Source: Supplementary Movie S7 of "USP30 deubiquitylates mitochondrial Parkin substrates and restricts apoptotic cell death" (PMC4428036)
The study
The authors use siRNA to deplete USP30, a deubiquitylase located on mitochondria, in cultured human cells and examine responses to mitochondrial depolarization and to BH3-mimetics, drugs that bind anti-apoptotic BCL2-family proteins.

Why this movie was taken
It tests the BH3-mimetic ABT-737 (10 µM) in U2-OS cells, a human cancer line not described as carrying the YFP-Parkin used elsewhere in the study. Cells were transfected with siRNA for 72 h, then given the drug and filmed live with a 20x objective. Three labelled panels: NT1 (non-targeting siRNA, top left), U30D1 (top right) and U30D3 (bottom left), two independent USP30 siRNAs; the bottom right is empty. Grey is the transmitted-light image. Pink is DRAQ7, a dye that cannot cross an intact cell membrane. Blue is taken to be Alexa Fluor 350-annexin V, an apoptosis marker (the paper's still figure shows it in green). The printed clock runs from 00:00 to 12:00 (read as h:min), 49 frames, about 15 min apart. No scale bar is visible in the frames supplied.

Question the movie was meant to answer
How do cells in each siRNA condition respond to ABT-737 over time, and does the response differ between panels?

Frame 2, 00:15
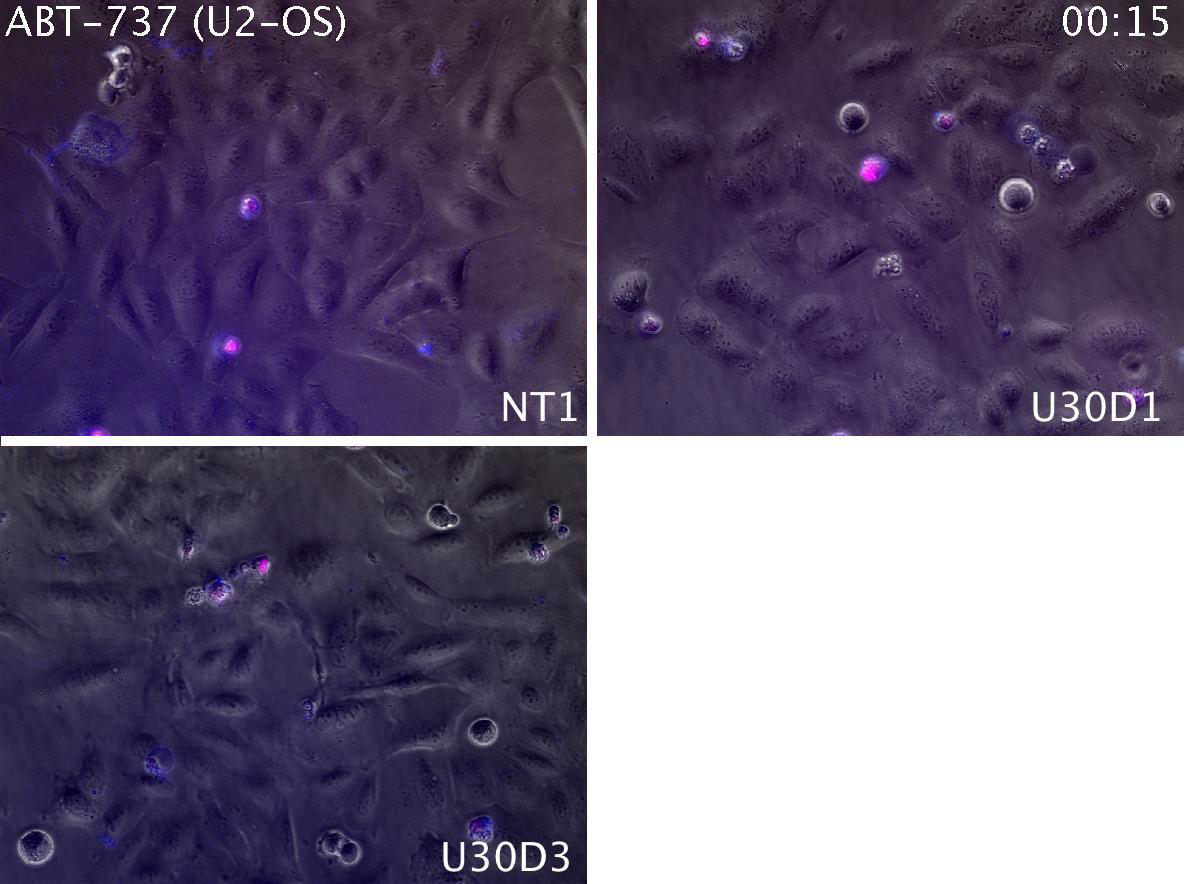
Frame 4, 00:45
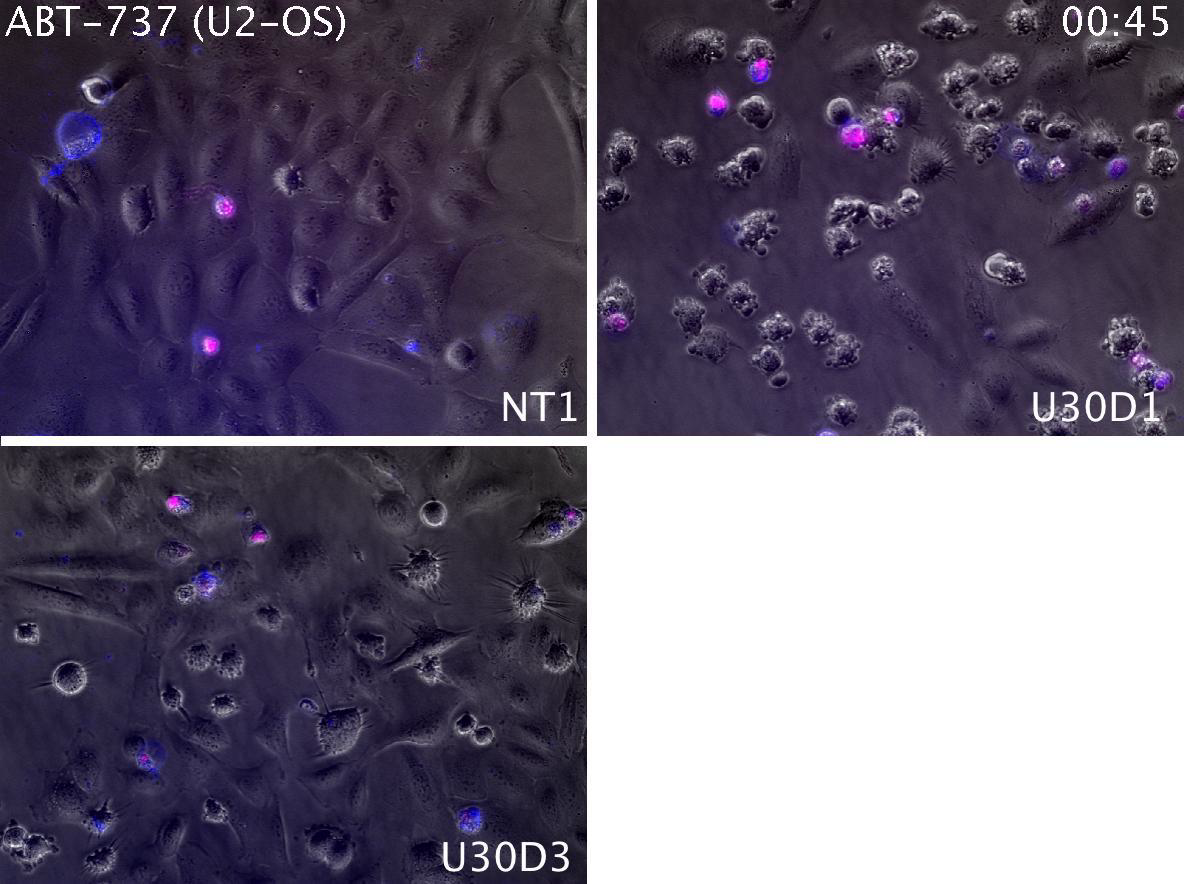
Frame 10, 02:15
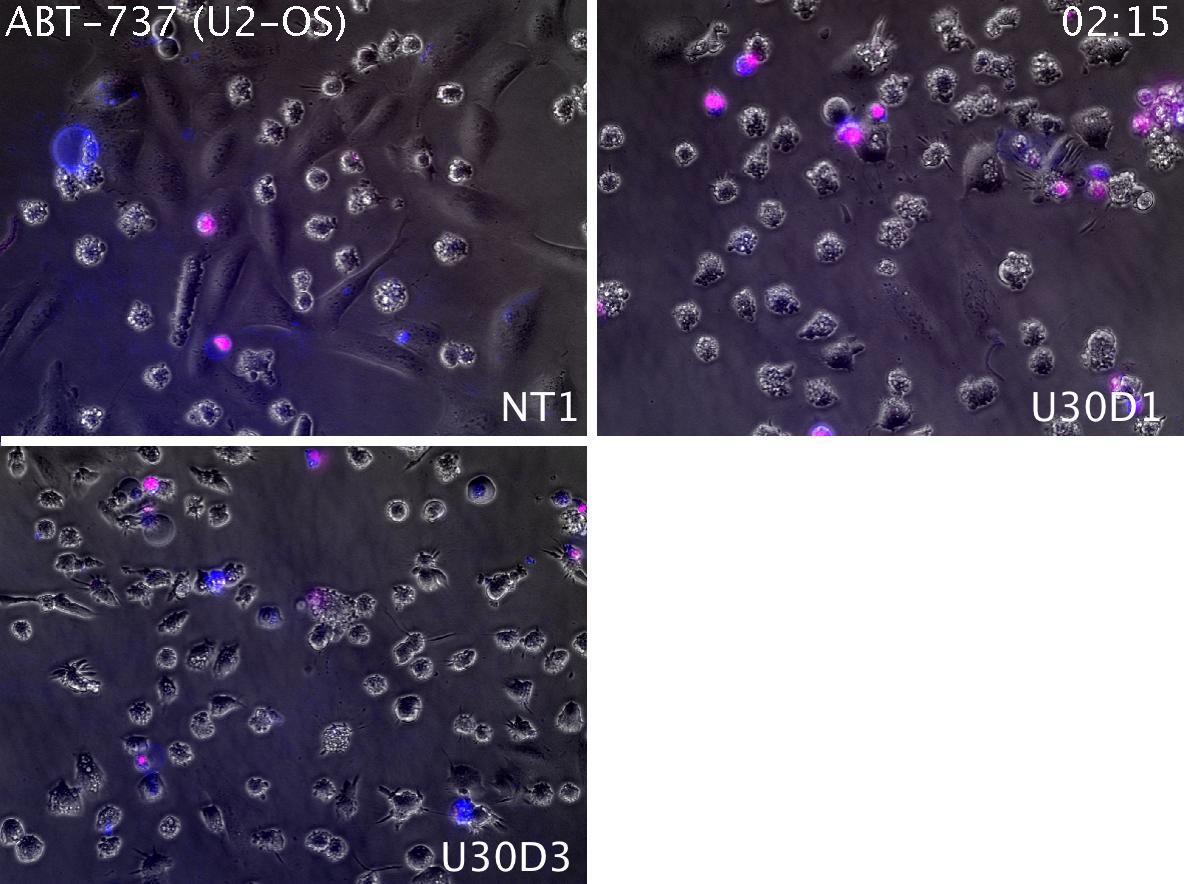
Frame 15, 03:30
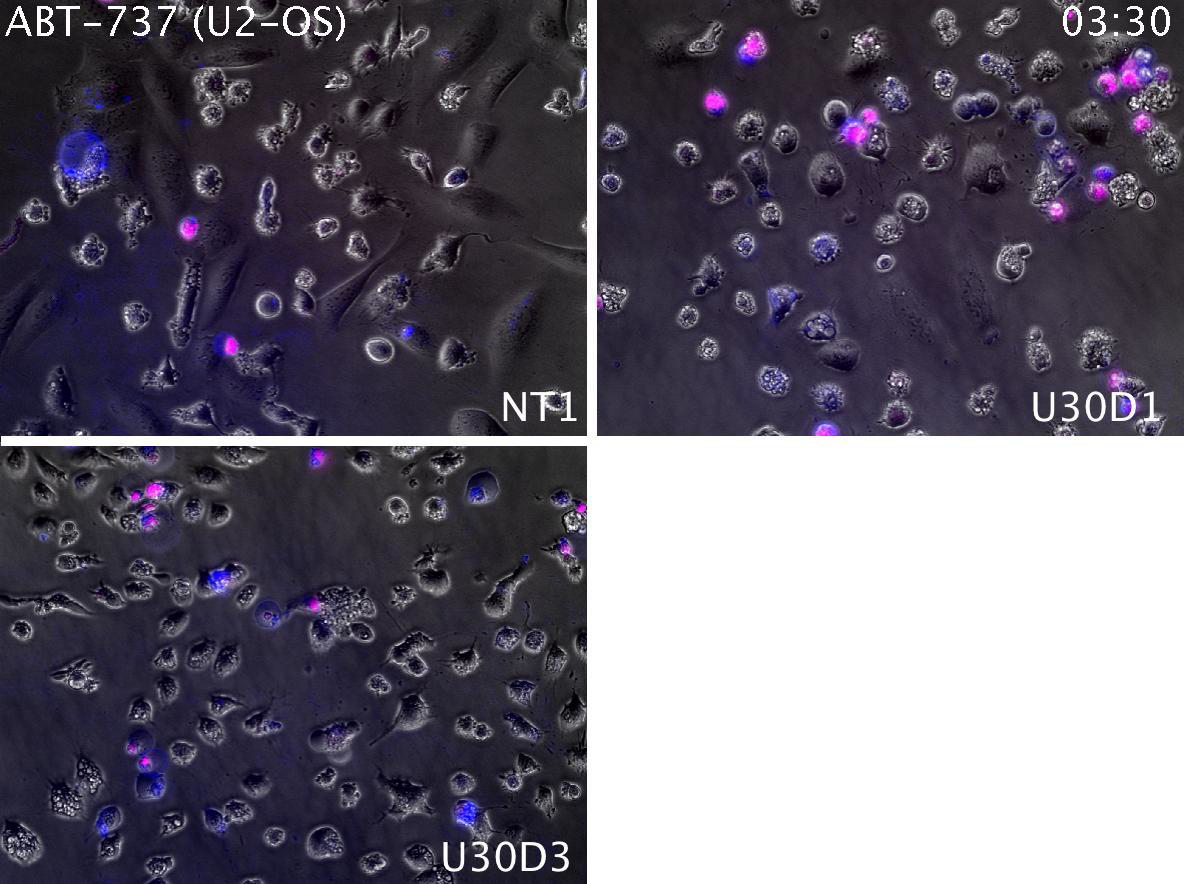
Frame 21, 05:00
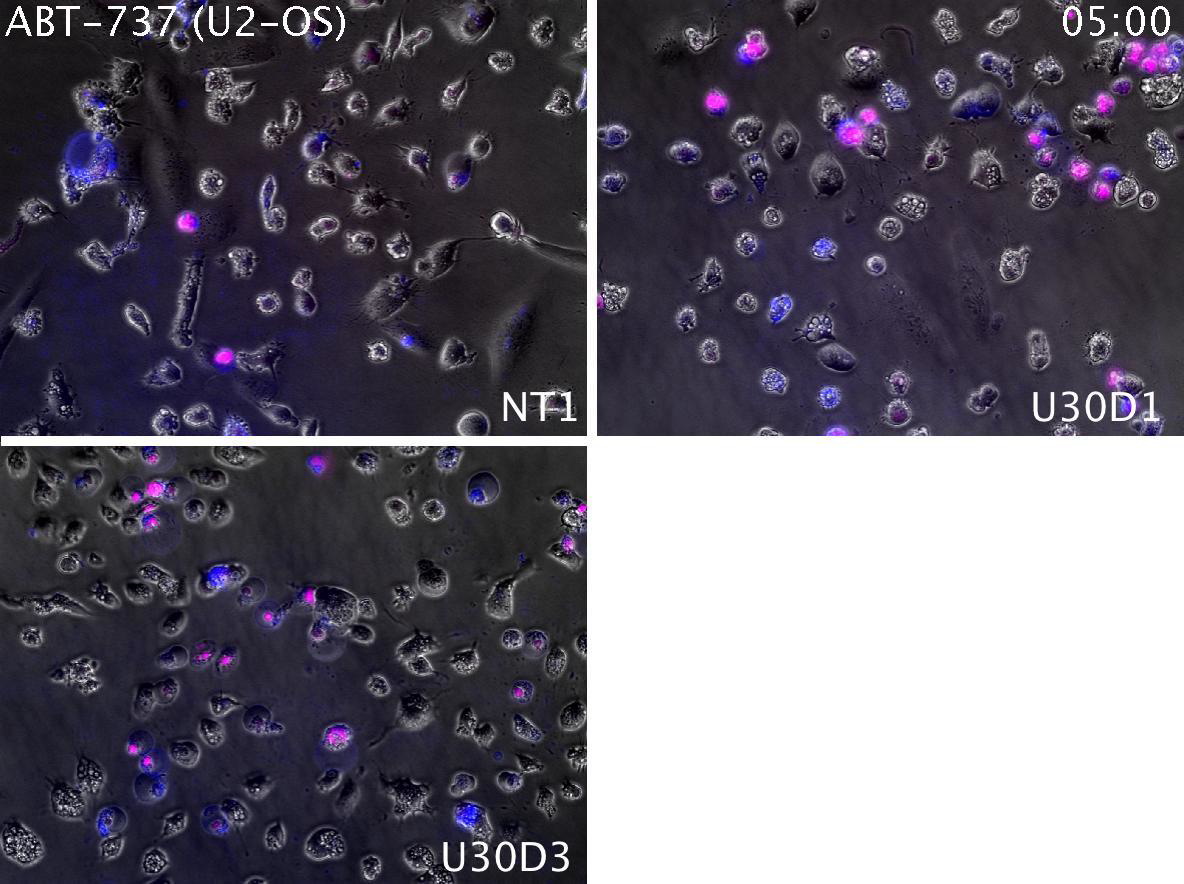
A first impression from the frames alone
The two USP30 siRNAs agree on when cells contract but disagree on how their membranes end. Seen: U30D1 cells contract first (mostly by about 00:45), yet many still exclude DRAQ7 or carry only faint signal at 10:00 to 12:00. U30D3 cells contract slightly later, then swell into clear balloons and admit DRAQ7 from about 03:00. If lysis were simply a passive countdown from contraction, U30D1 should leak first. Inference: commitment and rupture are set by separate processes, and one siRNA probably changes the second (ATP reserve, GSDME, volume regulation, or an off-target).

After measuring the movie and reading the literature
Two USP30 siRNAs give different final membrane leakage
In one filmed field per condition, cells with either of two siRNAs against USP30 round up within about 15 minutes of each other after ABT-737, yet 53 of 73 cells with one siRNA end with brightly dye-filled nuclei against 10 of 43 with the other (17 of 56 in controls), and the cause is untested.

What cannot be settled comes first: the U2-OS experiment is one field per siRNA, no cause was manipulated, and 0 of 4 other movies repeat the full pattern.

Apoptotic cells round up first and lose membrane integrity later (secondary necrosis). The first reader noticed that two USP30 siRNAs seem to agree on the first step and disagree on the second.

In this field that contrast is present. D1 cells round up at a median of 1.0 h, D3 at 1.25 h, controls at about 2 h. Of cells not already pink by 3 h, 53 of 73 D3 cells end bright, against 10 of 43 D1 and 17 of 56 controls. The wording needs correction. By a lower threshold 24 of 43 D1 cells carry signal, so most are dim, not sealed. Balloons occur in all three panels. D3 nuclei fill mainly around 6-9 h.

Scaling is the main worry. Background dye and corpse brightness do not suggest lower D1 gain, and self-normalised rise time still differs, 5.75 h against 2.25 h. But three- to four-fold hidden scaling would largely erase the end-point gap, D1 is uneven across its field, and mask sizes differ.

Several measurements go against a clean two-process story. Among cells that stain, rounding to half-staining takes 6-6.5 h in all panels, so a common delay is not refuted. And 7 of 53 D1 cells are corpses by 3 h against 3 of 80 D3 cells, so a minority of D1 does leak first.

Which oligo is odd? Controls lie nearer D1 in bright nuclei, which points to D3. Yet D1 rounds up earlier than controls and stains no more (14 of 43 against 29 of 56 at threshold 15), so a slow D1 remains possible.

The paper plots the DRAQ7 order at 6 h, D1 about 54%, D3 about 79%, n=3, but does not time rounding; its stills are at 2 h. Its blots show MCL1 lowered mainly by D3. Seed-driven MCL1 loss is known for a UCHL3 siRNA. Against an MCL1 route, D3 does not round up first, PARP cleavage looks equal in U2-OS at 2 h, and D3 does not leak more in RPE1. That commitment and lysis can be separated is known.

Verdict: a partly confirmed, half-published difference in one U2-OS field. A D3-specific effect is the leading explanation (about 40%), MCL1 one route (about 20%), field or display differences close behind (about 30%).

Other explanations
1) Field, well, dye or display differences, about 30%. For: one field; D1 left 16% vs right 56%; 3-4x gain would largely erase the end-point gap; the paper counts about 54% D1 DRAQ7-positive at 6 h against roughly a quarter here. Against: gain-free rise time; n=3 in the paper gives the same order D1<D3.
2) D1-specific slowing of lysis (GSDME, NINJ1, volume, ATP; none measured), about 20%. For: D1 contracts before NT1 but stains no more, and rises more slowly. Against: in RPE1 movies D1 has equal or more pink objects than D3; 7 of 53 D1 cells leak early.
3) Graded USP30 knockdown, D3 slightly deeper (Fig 5B), about 10%. Against: D1 contracts first and has the larger BAK rise.
4) Passive countdown from contraction: not refuted. Different slope and end level speak against it; the similar 6-6.5 h delays among stainers speak for a common clock.

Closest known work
Nearest: PMC4428036 (opened, source). Same: U2-OS, D1<D3 in DRAQ7 at 6 h. Left as new: only the timing comparison, near-equal contraction with different dye rise, in one field.
PMC8720079 (passages opened): GSDME loss delays SYTOX Blue entry with phosphatidylserine exposure unchanged. Same: commitment and permeabilisation separable, so that principle is not new. Differs: anti-Fas L929, defined gene.
PMC12719073 (passages opened): UCHL3 siRNAs 5 and 7 lower MCL1 by seed effect and UCHL3 siRNA synergises with BCLXL blockade. Same kind of oligo confound. Differs: other DUB, prostate cells; USP30 D3 not mentioned in passages returned.
PMC8718267 (passages opened): uses D1+D3 as a pool for mitophagy; no comparison of the two in death found.
PMC12697764 (opened, search words returned nothing; abstract): secondary necrosis can be GSDME-independent.
PMC10657445 (abstract only): NINJ1 and swelling in secondary necrosis.

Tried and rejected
Whole-panel pink area: poor readout, since a few bright D1 corpses make D1 and D3 look equal. Spliced frame 40 dropped. Gain: rescaled 1-6x and self-normalised; moderate gain error does not explain it, 3-4x would for end level. Uneven background in D1: not seen. General D1 resistance to leakage: not supported in RPE1. Ballooning as D3-only: rejected by eye. 'D1 equals NT1': narrowed, see counts at threshold 15 and rise times.

